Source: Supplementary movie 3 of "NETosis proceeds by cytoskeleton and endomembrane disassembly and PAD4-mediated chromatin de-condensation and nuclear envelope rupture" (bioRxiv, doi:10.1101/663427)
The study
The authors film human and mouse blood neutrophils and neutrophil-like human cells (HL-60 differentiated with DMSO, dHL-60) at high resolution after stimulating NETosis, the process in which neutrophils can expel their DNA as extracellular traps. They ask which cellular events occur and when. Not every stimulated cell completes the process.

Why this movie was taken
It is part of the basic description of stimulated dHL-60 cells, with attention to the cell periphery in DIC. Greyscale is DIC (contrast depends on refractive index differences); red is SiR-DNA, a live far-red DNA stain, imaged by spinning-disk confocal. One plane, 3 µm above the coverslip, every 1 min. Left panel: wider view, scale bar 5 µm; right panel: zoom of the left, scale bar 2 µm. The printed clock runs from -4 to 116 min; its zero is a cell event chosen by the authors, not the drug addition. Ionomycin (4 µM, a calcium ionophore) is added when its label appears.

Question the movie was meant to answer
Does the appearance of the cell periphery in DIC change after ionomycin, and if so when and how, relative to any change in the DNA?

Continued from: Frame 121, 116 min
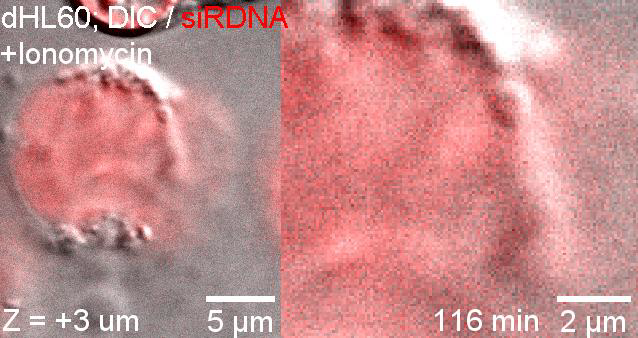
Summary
Calcium entry through ionomycin can remodel a neutrophil's actin cortex and loosen its chromatin; DNA escapes only if the nuclear and plasma membrane barriers both fail. This cell was already crawling and ruffling before the drug label, moving about 8 µm between -4 and 0 min. It spread with ionomycin present at -2 min, then stopped, withdrew its ruffles around 0 min and became a smooth, rounded cell by 6-7 min. The authors' companion recording of this same cell at the coverslip shows it shedding microvesicles at about 0-3 min, below the plane filmed here. The nuclear lobes merged between 7 and 13 min into one mass that was nearly circular by 26 min, while its texture slowly evened out. At 40-41 min the cytoplasm abruptly lost DIC contrast, consistent with plasma membrane permeabilization, yet chromatin stayed in a sharp 7 µm nucleus. At 55 min it abruptly doubled its area and filled most of the cell, probably after nuclear envelope rupture. It was held there until a local breach probably opened at 73-82 min. DNA was clearly outside by 97 min and reached about 4 µm beyond the former margin by 112 min, with most still inside at 116 min.

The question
Yes, in this cell. The main change is the sudden loss of DIC contrast at the periphery, starting at 40 min and nearly complete by 41-43 min, as if soluble contents leaked out. It follows nuclear rounding (7-26 min) and most of the nuclear smoothing, but comes about 14 min before chromatin bursts into the cytoplasm and over 30 min before DNA begins to escape. The outline persists, so the membrane leaks without visibly breaking. An earlier change comes first of all: ruffles and skirt disappear between -1 and 1 min, and the edge becomes smooth and rounded by 6-7 min, together with microvesicle shedding, the authors' time zero [PMC7502743]. A later one, local breakdown of the margin from 73-82 min, accompanies DNA release. The softening over the nucleus at 4-6 min is mainly a DIC change and is weak evidence of early DNA loosening. Motility before the label, one cell and no untreated control limit attribution to ionomycin.

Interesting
First, the membrane seems leaky to soluble protein about 14 min before the nucleus bursts, and still retains DNA for roughly 20-25 min after the burst. The pores may be too small for entangled chromatin, or residual cortex may hold it. I am fairly confident of the order, less of the cause. Dextrans of graded size, with membrane and actin markers, would test this.

Second, nuclear expansion takes one minute or less after slow smoothing, and the nuclear profile does not grow beforehand, suggesting that a weakened envelope fails at a threshold. I am confident of the speed; rupture is inferred. Fast imaging of lamin and a nuclear-localised fluorescent protein, with lamin levels or PAD4 activity altered, could test it.

Third, granule caps persist at opposite ends while DNA leaves through one flank. The caps may reinforce the margin, or simply be packed aside by chromatin. I am confident of the pattern in this plane, unsure of its role. 3D imaging of granules, membrane and actin across many cells would show whether breaches avoid caps.

